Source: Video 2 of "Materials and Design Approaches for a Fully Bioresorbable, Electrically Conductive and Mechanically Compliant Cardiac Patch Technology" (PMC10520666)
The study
The authors build a cardiac patch (BCEP) from a serpentine molybdenum (Mo) mesh on an elastic polymer sheet (POCO), and test its mechanics, its biocompatibility and how heart cells behave on it. Plain POCO without metal is the non-conductive control.

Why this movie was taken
To look at contraction behaviour of human induced pluripotent stem cell-derived cardiomyocytes (hiPSC-CMs), partially dissociated with trypsin, seeded as isolated clusters and cultured for 7 days on a patch. Cells are loaded with fluo-4 AM (green), which reports cytoplasmic calcium. No electrical stimulation is described. Single panel; images every 0.1 s for 10 s. Scale bar 200 µm. Unsure: the supplement lists Video 2 as cells on POCO, but the frames show dark serpentine bands that match the Mo mesh of the BCEP, so the files may be swapped and this is probably the BCEP sample.

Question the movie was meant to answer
Does calcium signal or cell position change over time in the clusters, and how does the timing in different clusters compare?

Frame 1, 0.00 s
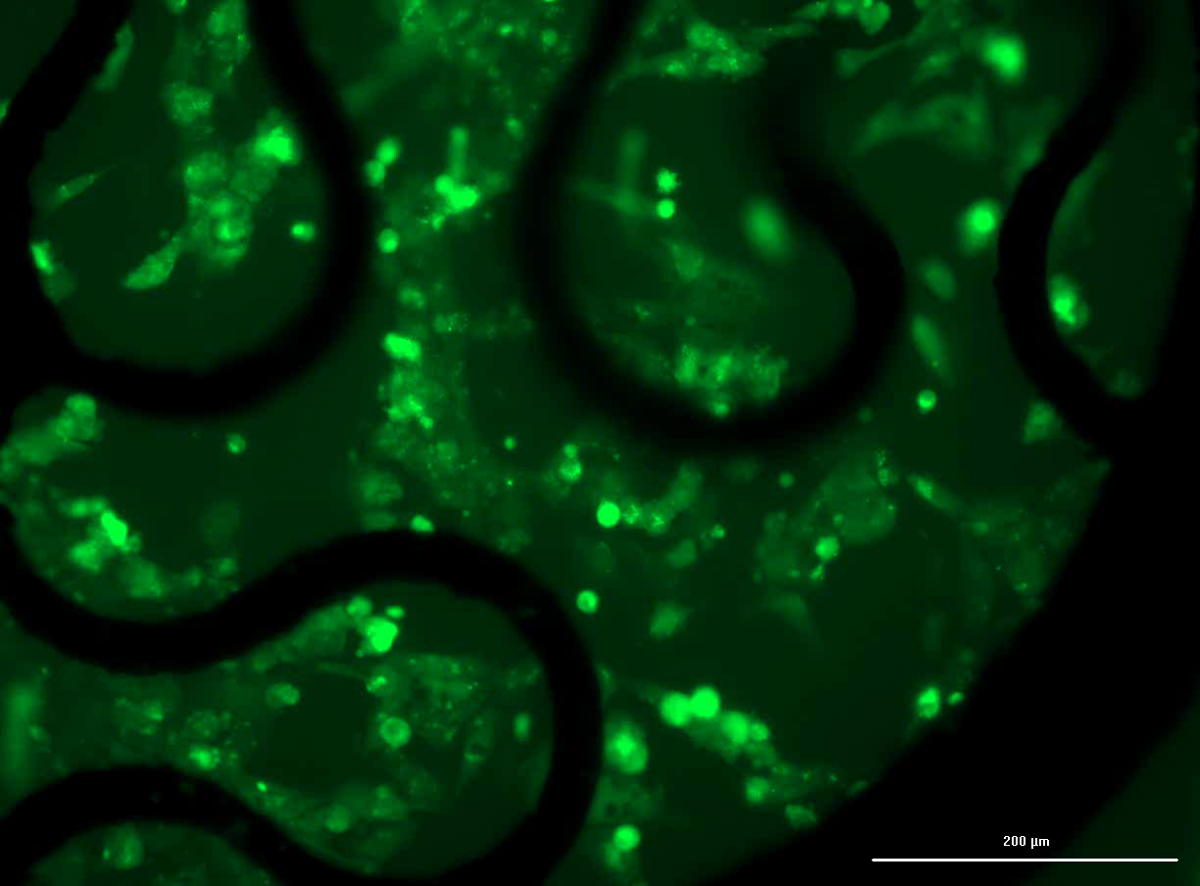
These hiPSC-derived cardiomyocytes have spent 7 days attached to a patch as scattered clusters, and each cluster could act as its own small pacemaker. In immature cardiomyocytes generally, spontaneous depolarisation opens L-type calcium channels, and the entering calcium triggers more release from the sarcoplasmic reticulum through ryanodine receptors. Calcium binding to troponin C then lets myosin pull on actin, until SERCA and the sodium-calcium exchanger clear the calcium and the cell relaxes. Gap junctions pass the depolarisation between touching cells, so a cluster tends to fire as one, while separated clusters keep their own time unless cells or a conductor link them. Fluo-4 reports the calcium step and cell displacement reports the contraction; the movie tests whether clusters share a rhythm without pacing.

At this moment the cells sit as multicellular aggregates, spread or spindle-shaped cells and single round cells in the windows between opaque serpentine bands, probably the molybdenum mesh, which could hide any cells bridging them. Moderately fluo-4-bright spread cells are the likeliest responders. The intensely bright round cells may be thick, poorly attached or calcium-overloaded and dying. One frame cannot separate high calcium from heavy dye loading, so which clusters are resting or firing remains open.

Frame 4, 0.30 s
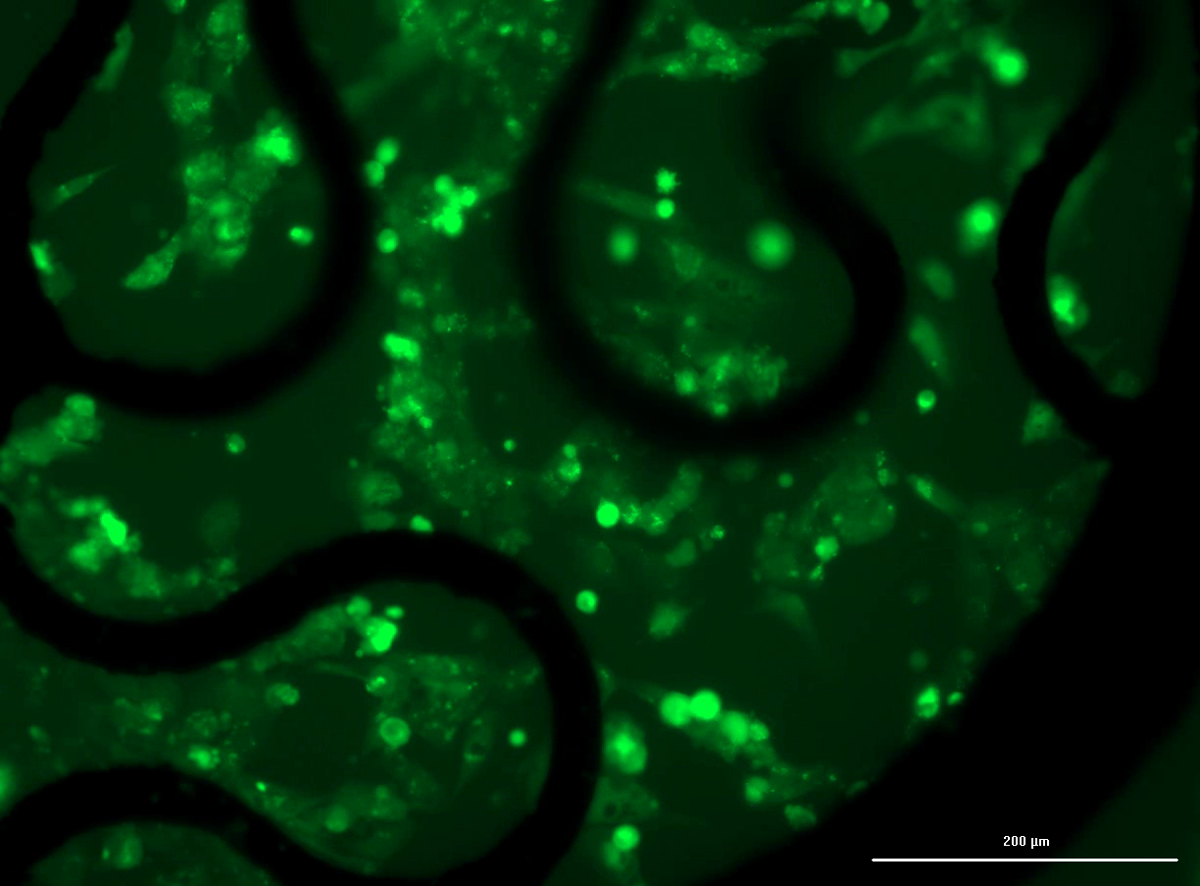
Several round cells are swinging through the medium rather than contracting, which supports poor attachment for this subset. The bars and smears at 0.00 s were mostly these cells moving during the exposure. In separate windows they sweep the same way at about the same moment, some by tens of micrometres, then by 0.20 s have slowed to compact discs and drift slightly back by 0.30 s. That is far more than an attached cardiomyocyte usually shortens, while the spread cells and mesh hold position. A brief movement of medium, perhaps from a stage jolt, acting on loose or tethered cells is the likeliest cause. A contraction hidden from view could have tugged some of them, but it would not easily explain the shared swing across windows.

Their apparent brightening comes from light no longer being smeared along a path, so it is not evidence of calcium release. The attached clusters show no clear fluo-4 rise or shortening, so they have not visibly fired, and 0.3 s is too short to judge their rhythm.

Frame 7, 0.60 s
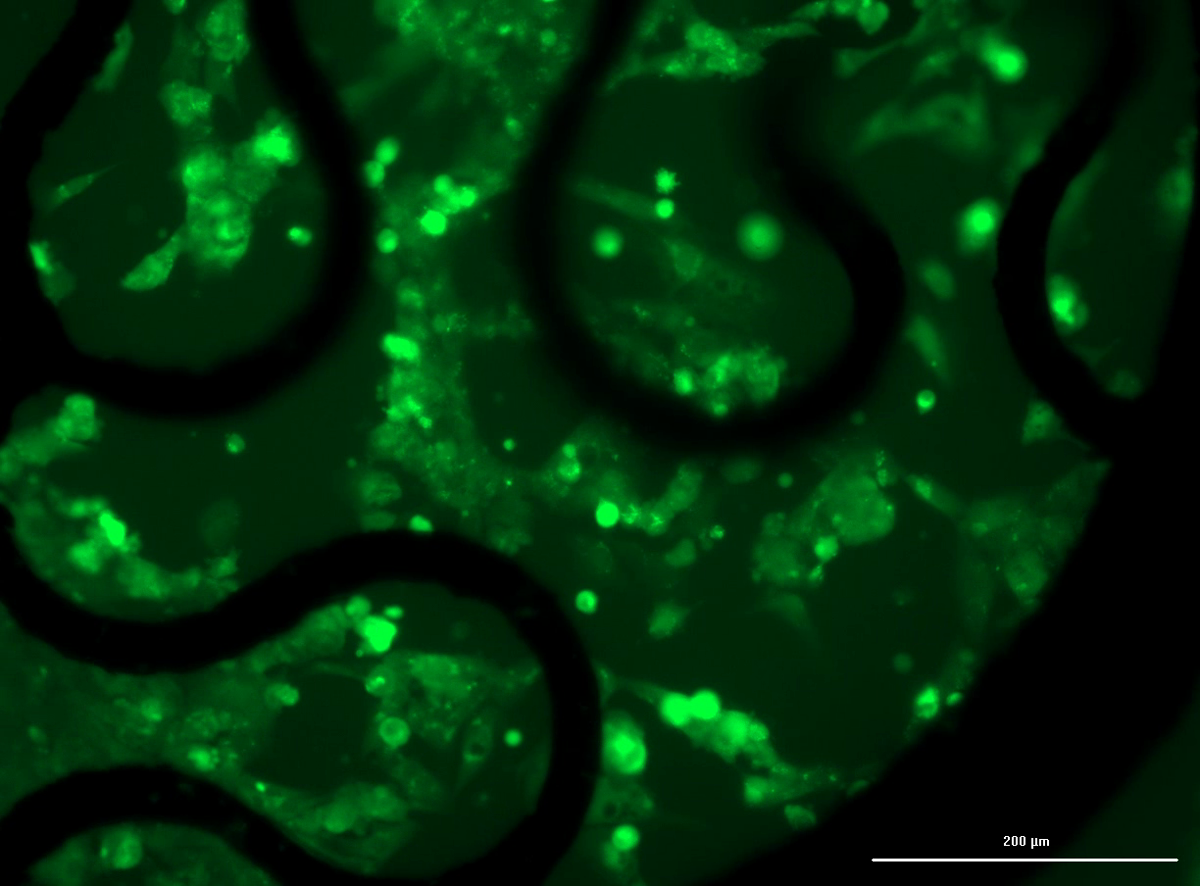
Attached cardiomyocytes in several windows now fire almost together: their cytoplasmic calcium rises in what looks like the upstroke of a spontaneous transient. The rounded cluster near the solid edge leads. By 0.50 s it has made about 40% of its rise, and the thin sheet beside it and the lower-left sheet about a third, while the central strip has barely begun and the upper-left aggregate has not risen. By 0.60 s all of them are bright. The background, slender spindle cells and several round cells barely change, so this is not a lamp flicker. Those non-responders may be non-myocytes, uncoupled or damaged cells.

Onsets within 0.1 s of each other suggest electrical coupling, probably through cells bridging beneath or over the bands, and the staggered start hints that the impulse reaches the upper-left aggregate last. A role for the metal is untested here, and one shared transient could be coincidence.

Loose round cells drift roughly 10 µm further, mostly by 0.50 s and starting before the clear calcium rise, so passive motion still fits; another enters view beyond the right-hand band. Shortening of attached clusters is not yet clear, and contraction normally lags calcium.

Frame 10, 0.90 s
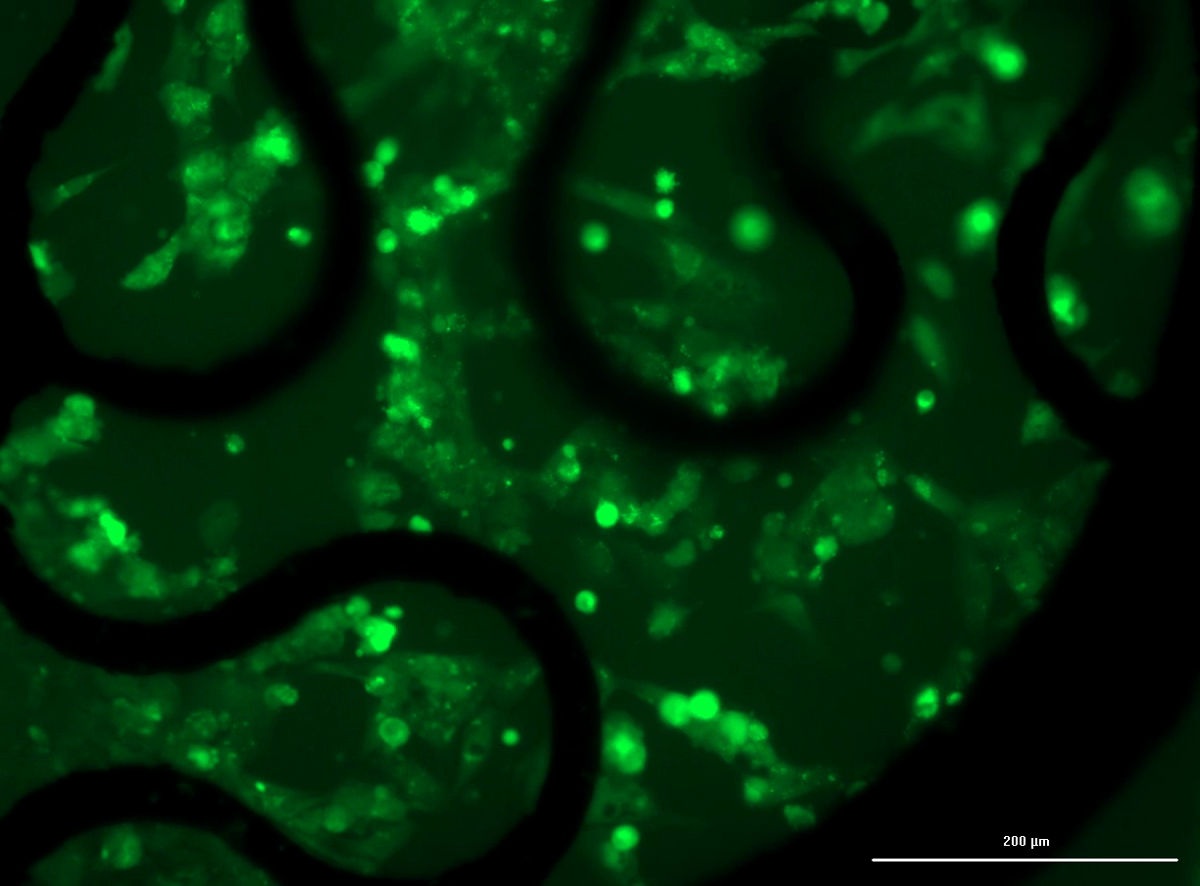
The firing cardiomyocytes are now clearing calcium together, though not at the same speed. From a shared peak near 0.60 s, the rounded cluster near the solid edge loses almost half its rise within 0.1 s and is close to its pre-beat level by 0.90 s, while the lower-left sheet and upper-left aggregate still hold about a quarter of theirs. Slender spindle cells change little. The slower fall after a rapid rise fits calcium release followed by removal, probably mainly by SERCA into the sarcoplasmic reticulum and by sodium-calcium exchange, with dye unbinding adding some delay; blocking SERCA is known to shrink transients in hiPSC-CMs (PMC3069979). The rounded cluster may therefore remove calcium faster or repolarise sooner. Near-simultaneous onset and peak across windows strengthen the case for a common beat, though a second beat is needed to exclude coincidence.

The loose cell beyond the right-hand band drifts about 15 µm further into view and keeps brightening as the clusters dim, so it is not reporting their calcium. Loose cells in other windows drift the same way by about 8 to 10 µm, so moving medium still fits, although contraction could contribute to the flow. Attached clusters show no clear shortening; weak, nearly isometric contraction remains possible.

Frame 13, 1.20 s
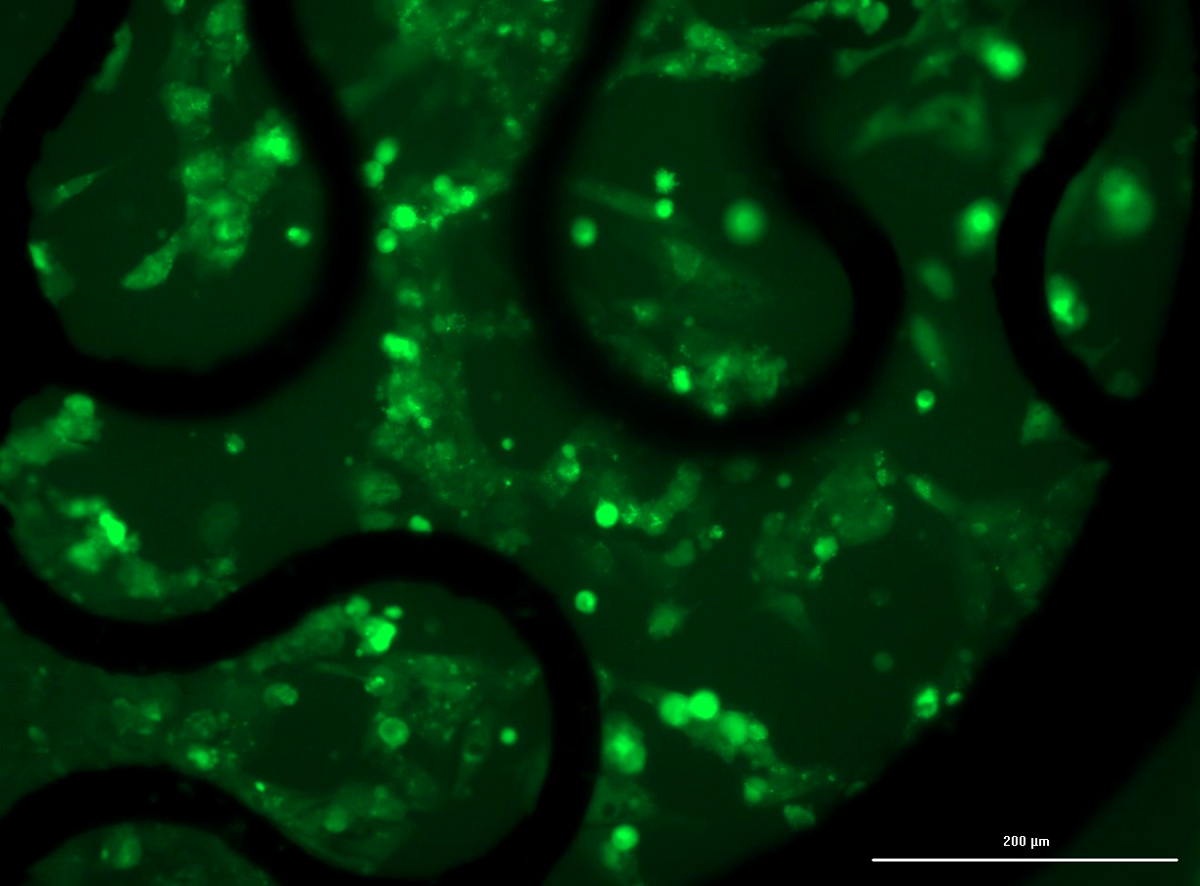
The responding cardiomyocytes are finishing calcium removal and settling into diastole. Fluo-4 in the rounded cluster near the solid edge has nearly levelled off, while the lower-left sheet and upper-left aggregate are still falling, and by 1.20 s all three lie slightly below their pre-beat level. This slowing tail is expected as SERCA and sodium-calcium exchange have less cytosolic calcium left to clear. The slide below the starting level is probably dye bleaching rather than lower calcium, because the non-responding spindle cells dim steadily too. No cluster starts a second transient, so the interval between beats is already longer than about 0.6 s, and whether the shared rhythm repeats is still unknown.

Loose round cells keep drifting in the same general direction: nearly 20 µm beyond the right-hand band, but only about 5 to 10 µm in other windows. Attached clusters and spindle cells hold position. Because the drift persists without reversing while calcium declines, it fits moving medium better than a contraction-relaxation cycle; the unequal distances probably reflect local flow and tethering. Attached clusters still show no measurable shortening or relengthening.

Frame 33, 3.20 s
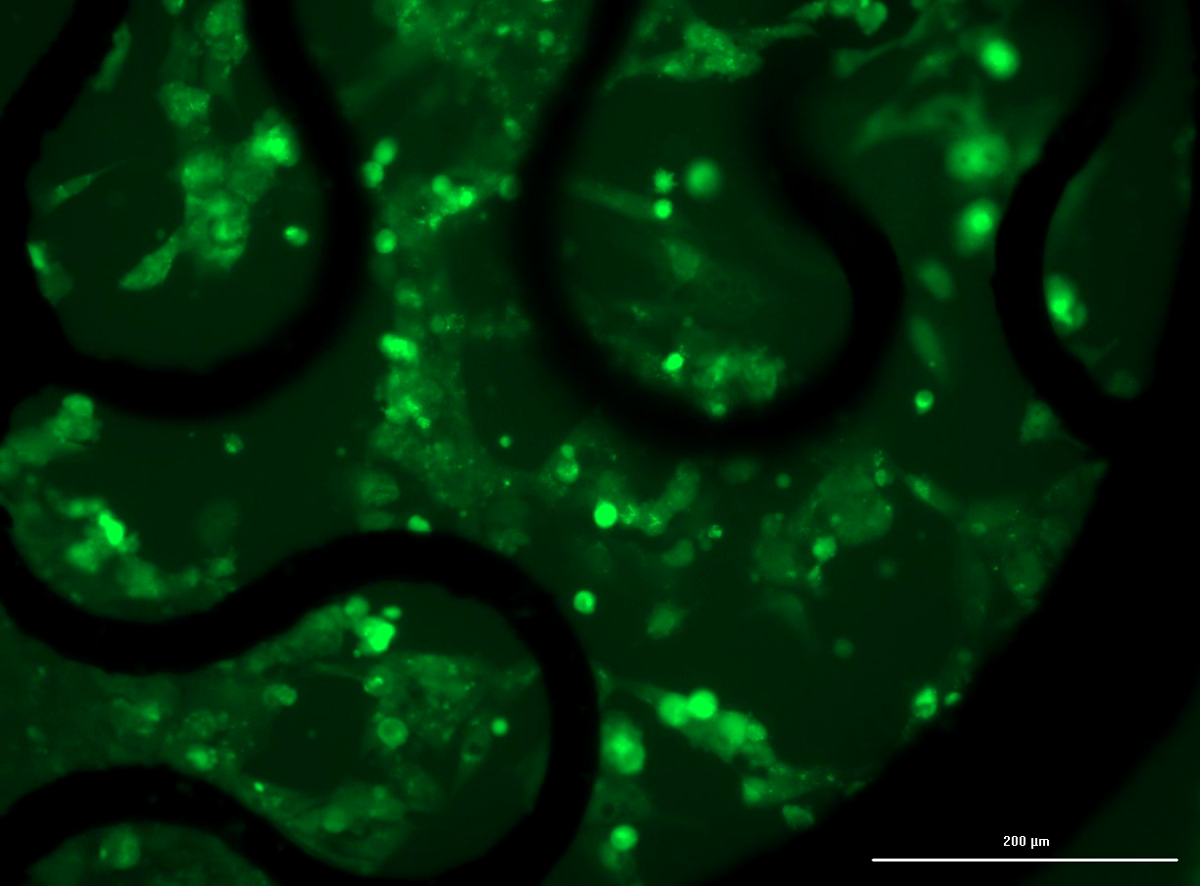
The attached cardiomyocytes fire a second and then a third time in this interval, again as a group, so the shared calcium rise near 0.5 s was not a one-off coincidence. Fluo-4 starts to rise at 1.70 s, clearest in the rounded cluster near the solid edge, the thin sheet beside it and the lower-left sheet, and peaks everywhere at 1.80 s. After recovery the same sequence begins at 2.90 s, peaks at 3.00 s and is fading by 3.20 s. Intervals of about 1.2 s, or roughly 50 beats per minute, fit a steady spontaneous pacemaker whose cells slowly depolarise between beats.

The order repeats: at the first step of each beat the rounded cluster has made half or more of its rise, the central strip less than a quarter and the upper-left aggregate a tenth or less. The impulse therefore probably reaches the upper-left aggregate last, by a few hundredths of a second. Hidden cell bridges could carry it, but a role for molybdenum remains untested.

The large loose cell beyond the right-hand band travels roughly 100 µm, disappearing behind the band and emerging in the next window. Other loose cells drift the same way through rests and beats alike, so moving medium carries them rather than contraction. The attached clusters still show no clear shortening.

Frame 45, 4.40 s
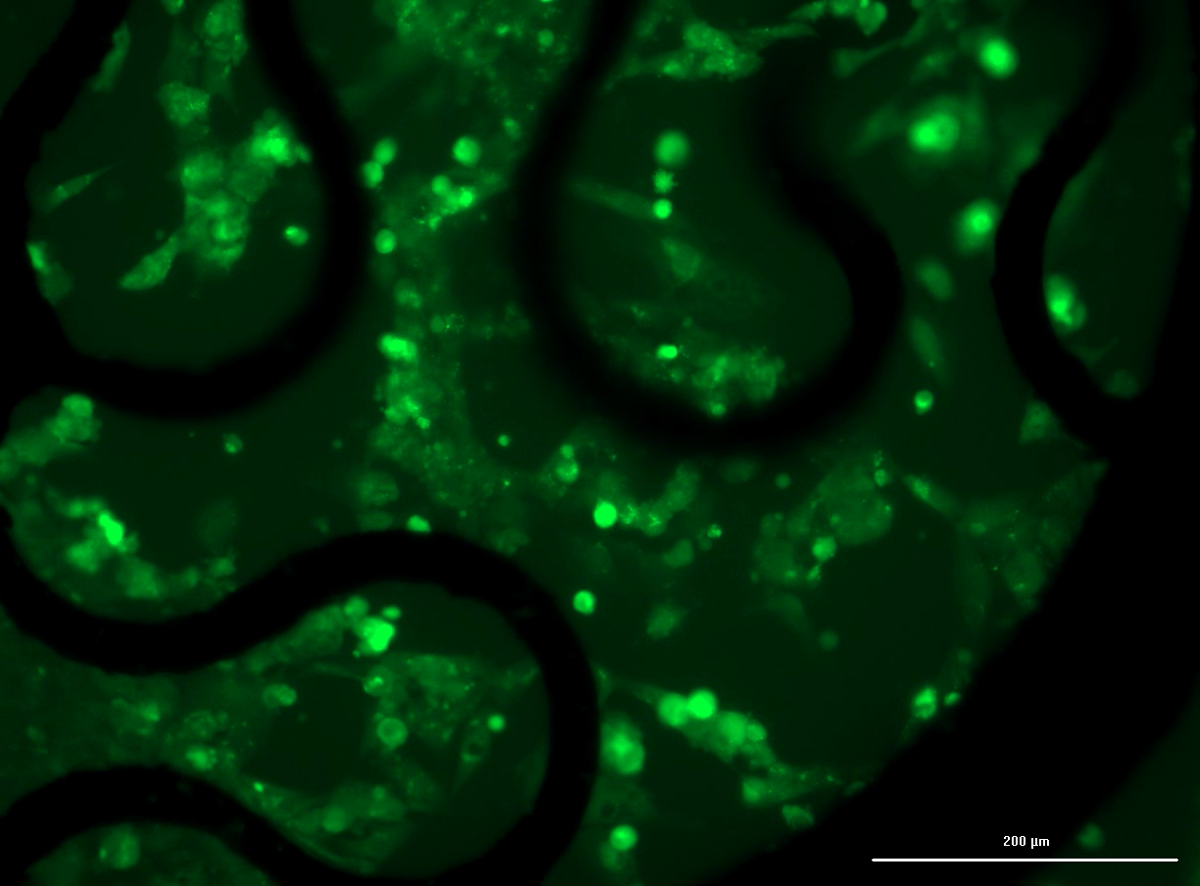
The attached cardiomyocytes finish their third calcium transient and fire a fourth, again as a group. Fluo-4 fades after 3.20 s to near its resting level by about 4.00 s. At 4.10 s the rounded cluster near the solid edge has already made about 90% of its rise and the lower-left sheet nearly two thirds, but the upper-left aggregate only about a quarter; all peak by 4.20 s. This beat follows the third by about 1.2 s, like the two intervals before it, so one steady pacemaking source near 50 beats per minute now fits well.

The upper-left aggregate has been last in every beat. A repeated order favours an impulse spreading through coupled cells over independent clocks that happen to match, although differences in how fast calcium rises in each cluster could add to the apparent delay. By 4.40 s the rounded cluster has nearly recovered while the lower-left sheet and upper-left aggregate remain partly raised, as after earlier beats.

Loose cells drift about 25 to 40 µm in one direction through both decay and upstroke, while neighbouring anchored round cells barely move. This again indicates flow; the attached clusters still show no clear shortening.

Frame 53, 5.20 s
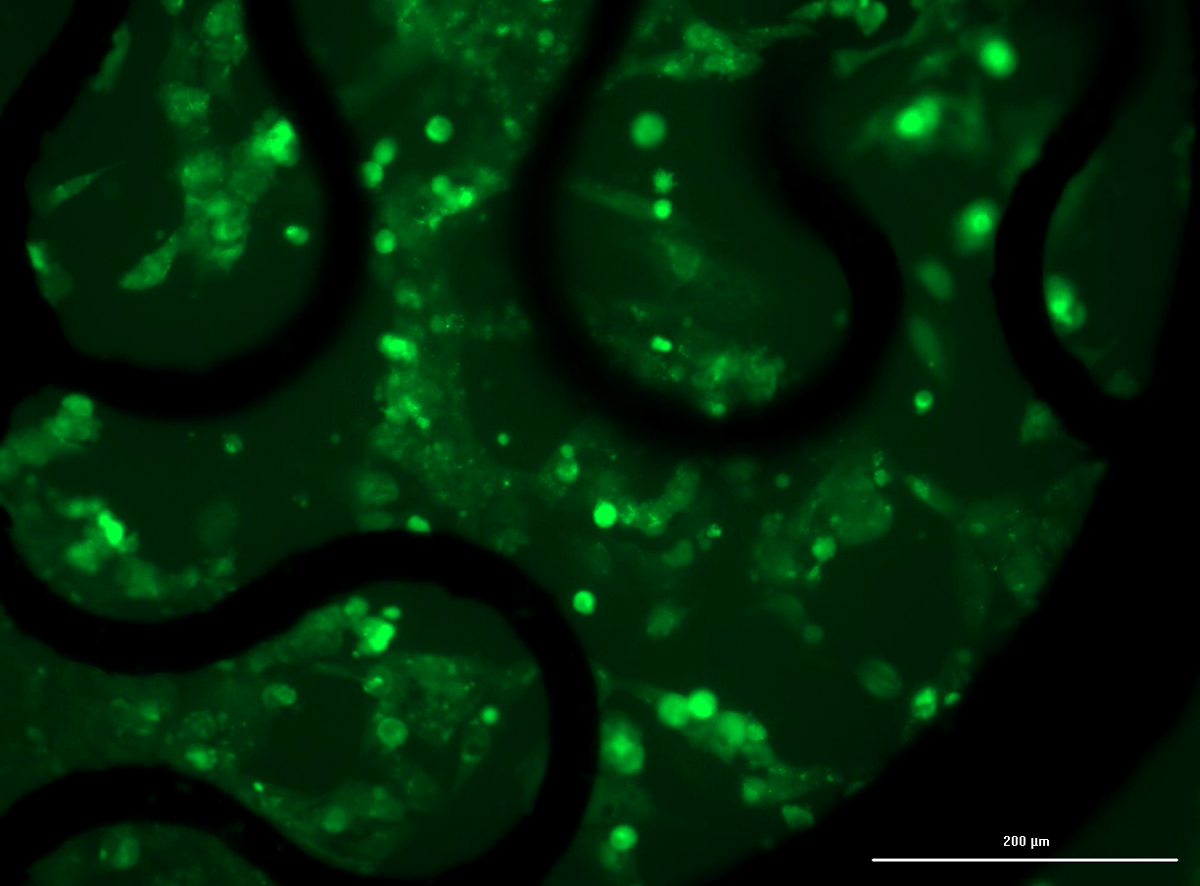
The attached cardiomyocytes clear the calcium of their fourth beat and return to diastole, again as a group. Fluo-4 in the lower-left sheet and the upper-left aggregate fades from its partly raised level at 4.40 s, while the faster rounded cluster near the solid edge has little left to lose. None has begun a fifth transient by 5.20 s. With onset near 4.1 s and a steady interval of about 1.2 s, the next beat is due at about 5.3 s; a longer pause would point to irregular pacemaking or a missed beat.

Loose cells keep moving at a nearly steady pace through this recovery, about 20 µm in the upper central windows, while two small round cells beside one of them stay anchored. Another cell appears in the open area beside the solid edge, probably carried from behind it. Steady travel without a beat-linked pulse fits flow, and the attached clusters show no clear relengthening, so any mechanical response remains too small to resolve.

